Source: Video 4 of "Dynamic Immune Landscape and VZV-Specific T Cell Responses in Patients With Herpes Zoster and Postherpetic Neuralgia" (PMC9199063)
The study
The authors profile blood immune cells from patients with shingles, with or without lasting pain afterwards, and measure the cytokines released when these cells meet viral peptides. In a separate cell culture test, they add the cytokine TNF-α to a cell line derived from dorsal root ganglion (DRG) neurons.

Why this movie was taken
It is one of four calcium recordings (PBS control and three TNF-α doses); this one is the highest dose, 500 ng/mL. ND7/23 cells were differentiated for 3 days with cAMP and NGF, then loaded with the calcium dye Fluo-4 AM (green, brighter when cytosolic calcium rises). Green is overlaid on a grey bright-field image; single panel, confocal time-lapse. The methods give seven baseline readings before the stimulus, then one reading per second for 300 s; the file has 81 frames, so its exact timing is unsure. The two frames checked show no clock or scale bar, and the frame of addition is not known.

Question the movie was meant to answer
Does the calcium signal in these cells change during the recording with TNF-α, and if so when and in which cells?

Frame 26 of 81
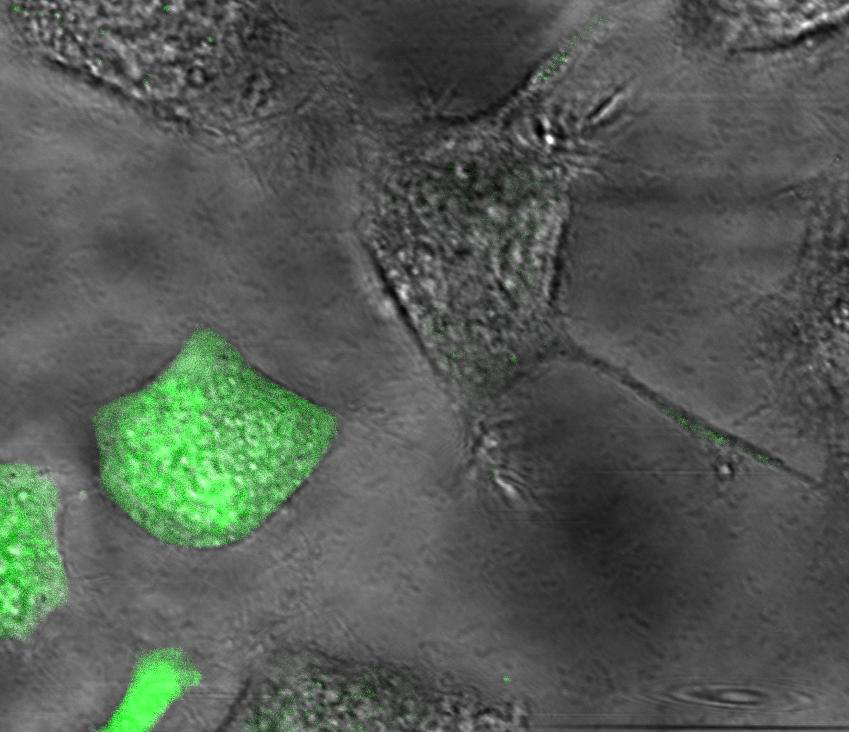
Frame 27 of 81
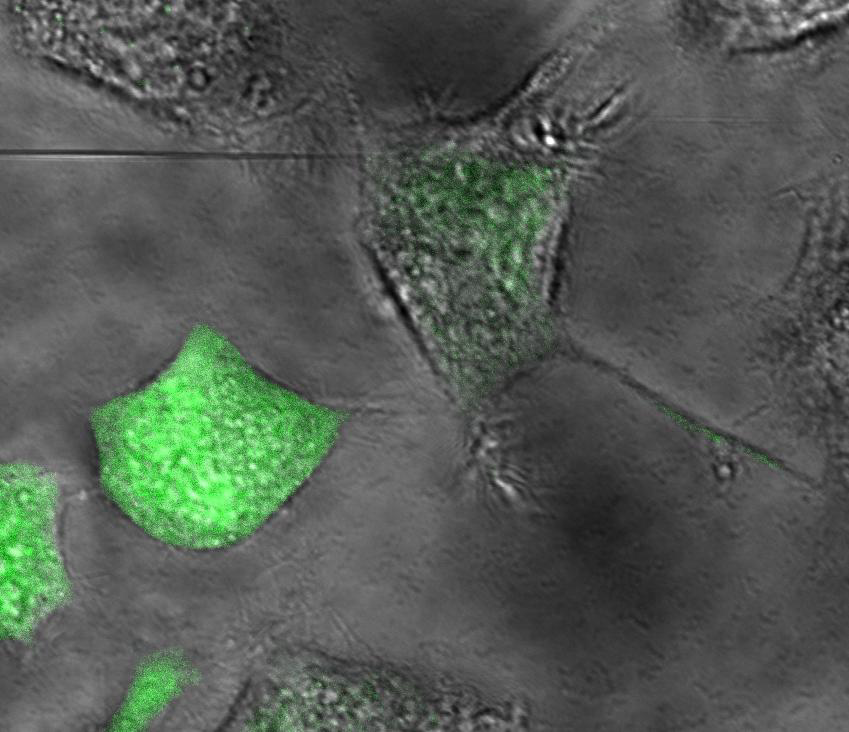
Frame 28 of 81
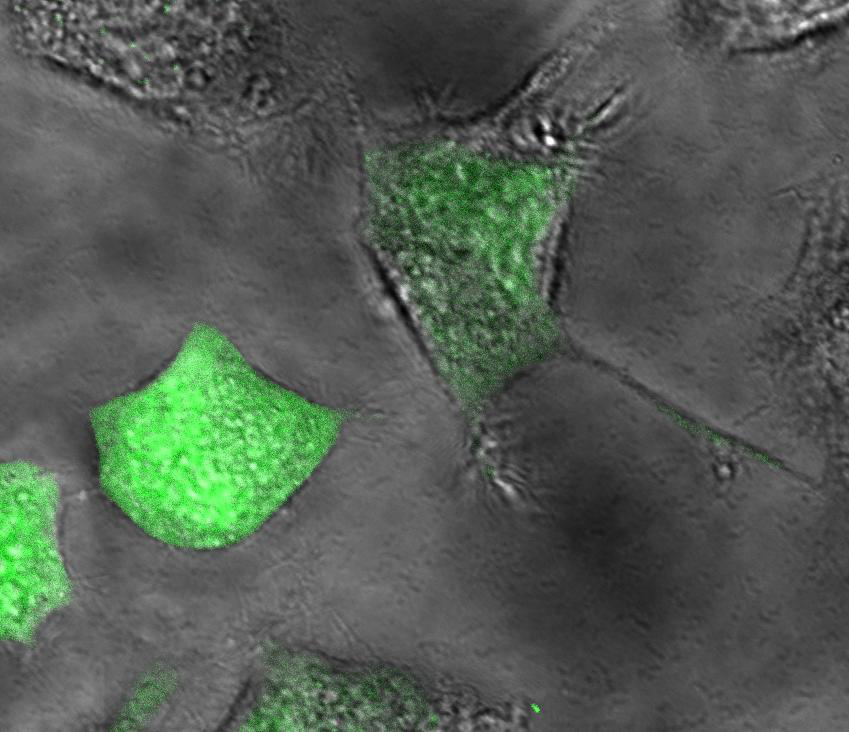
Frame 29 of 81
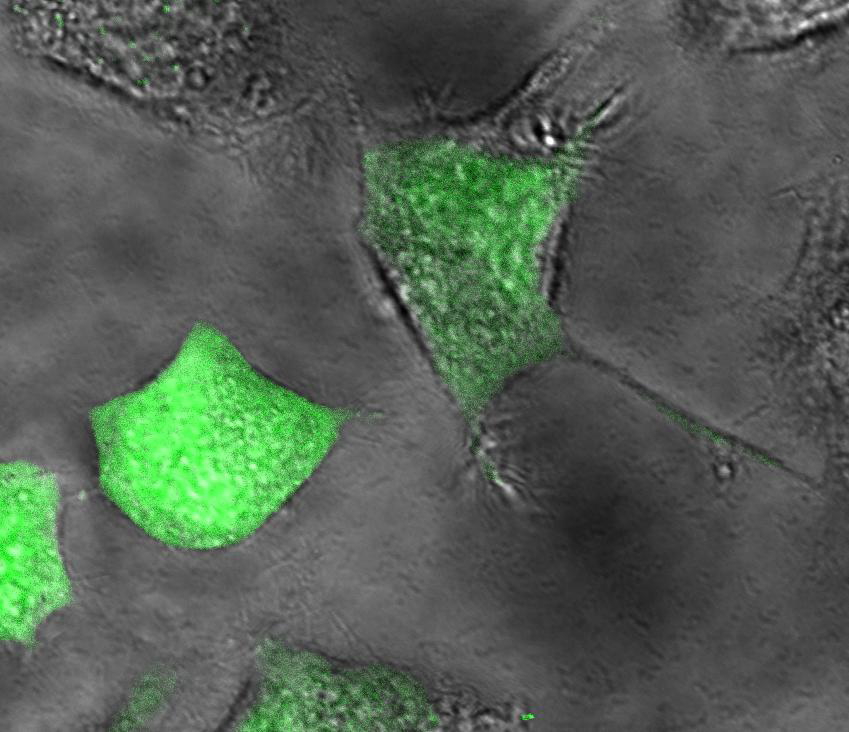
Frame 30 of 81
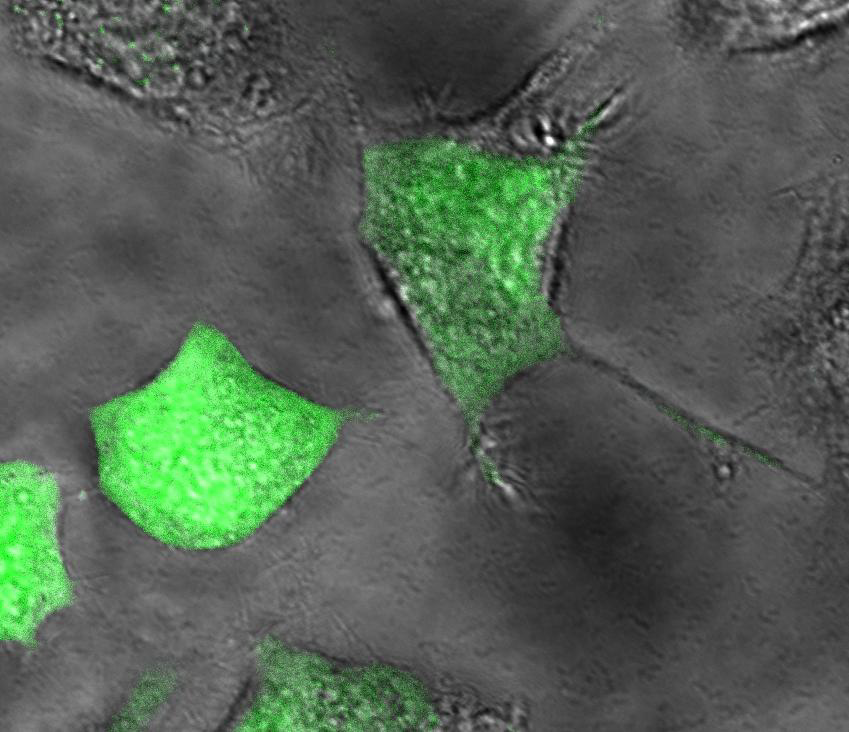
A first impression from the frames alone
A thin thread with one bead appears to join the two cells that respond first. The close-ups show a small compact bead in the gap between the rounded cell and its edge neighbour, with a faint thread toward one or both cells. It keeps its place from frame 26 to the end and is only doubtfully visible before the jolt. It looks faintly Fluo-4 positive near the peak of the transient and grey later. The notes do not mention it. In other cells, a central bead on a thin bridge can be a midbody left by division, a tunnelling nanotube with a varicosity, or a beaded retraction fibre. If it is a midbody, the two cells are sisters, which could explain their similar pre-jolt signal and their joint rise at frame 26. Debris resting in the gap remains possible.

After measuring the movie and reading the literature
A beaded thread spans two calcium-responding cells
In one movie, one thin beaded thread lies in the gap between two neighbouring nerve-like cells and its bead briefly lights up with calcium dye, but what the thread is, and whether it links the cells, cannot be told.

The tests that would name this structure (a z-stack, markers, a past division, dye transfer) cannot be run on this movie, and the bead's motion did not help: it drifts with the whole field. What follows rests on one thread in one movie of four.

The structure is there. Averaged frames show a compact body between the rounded cell and its neighbour at the left edge, with an arm toward each. After the jolt both arms measure 17-19 grey levels, against a background 99th percentile of 9-11. It does not appear at frame 26: it is clear from frame 10, after a change of focus, and vague before.

The bead carries dye signal. Green is absent before the jolt, about 13-28 in frames 29-40, and gone from frame 53, with dropouts that point to compression or a display cutoff. Of eight compact bright spots only this one turned green, though the other seven are clustered or lie at cell edges. No green was resolved in the arms. A thin process at the right of the field also brightened and had faded by frame 60. The best reading is a dye-loaded swelling on a fine membrane strand. Against that, a free particle in Video 3 also brightened, without ever fading, so a detached vesicle remains possible. Retraction fibre, midbody, nanotube and fine process cannot be separated here.

Whether the thread links the cells is untested. The two cells do rise in the same frame, and their earlier traces correlate at 0.80. But three other pairs of fifteen correlate as well, and a jolt that disturbs the whole image comes just before the rise. A bottom-left strip is bright in the same frame, though it drops at once and may not be a separate cell. Afterwards the pair diverges: by frame 81 the rounded cell is at 3 of 141 and the edge cell at 105 of 154. An open, wide bridge is unlikely; a narrow, brief or closed one is not excluded.

The paper reports whole-cell intensity only, and Figure 6D does not resolve the thread. No similar bead was seen by eye in sampled frames of the other three movies, a weak test. Sister cells with lasting, conducting bridges are known, as are calcium-carrying nanotubes and vesicles on retraction fibres. What is left is one unidentified example in this cell line.

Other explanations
1. Retraction fibre or fine process with a swelling: about 45%. For: other fine fibres around these cells; a thin process with an early-fading signal. Against: no other single central bead was seen.
2. Midbody on a persistent or cut bridge between sisters: about 20%. For: one bead, about midway, an arm each side. Against: no division seen, no marker, calcium diverges, though a closed or cut bridge would allow that.
3. Tunnelling nanotube with a varicosity: about 7%. For: spans a short gap. Against: suspension not shown, arms without green.
4. Debris or a detached vesicle beside a streak: about 25%. For: a free particle in Video 3 rises from 6.5 to 39; bead motion equals field drift. Against: that particle stays at 34 while its cell returns to 3, unlike this bead, which returns to 0.
5. Codec or display artefact: about 3%. Against: seen in bright-field before any green and in frames 27-81. Its green timing is, however, distorted by this.

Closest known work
Nearest opened: PMC7594744 (passages). Mouse embryonic stem cell sisters stay joined by tubulin bridges carrying midbody markers; bleaching GFP in one dims the other. Same: thin bridge with a central body between neighbours. Differs: lineage, markers and transfer were tested there; none here. What is left as new: one unidentified bead on a thread in an ND7/23 culture, with its own brief Fluo-4 signal.
PMC3469499 (opened): immature neurons form short-lived nanotubes (mean 7.1 um, about 15 min) to astrocytes that carry depolarisation and calcium signals; one cell was stimulated, unlike here.
PMC5322400 (opened): nanotubes and electrical coupling in SH-SY5Y cells.
PMC11473597 (opened): migrasomes, about 2 um vesicles on retraction fibres, with calcium needed for growth; our bead predates the response.
PMC5260982 (abstract not fully read): nanotubes between neural cells. No ND7/23 case found in two searches.

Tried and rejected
Bead motion as a tether test: uninformative. Assigning the bead to a parent cell by fitting a thresholded copy: rounded 0.92, edge 0.91, central 0.91, bottom 0.95, so no choice possible. Pull of cell margins at thread ends: the edge cell bulges about 2 px at y=498-502, the rounded cell shows no spike. Frame-to-frame pre-jolt correlation (rounded/edge 0.29, rounded/bottom 0.79, rounded/central 0.57): dropped from the argument, because bottom and central are near zero on the display before the jolt. Level correlation as evidence of sisterhood: rejected, other pairs match it. Background green of 73 and 120 came from boxes probably clipping cells; cleaner boxes gave 0-0.55.

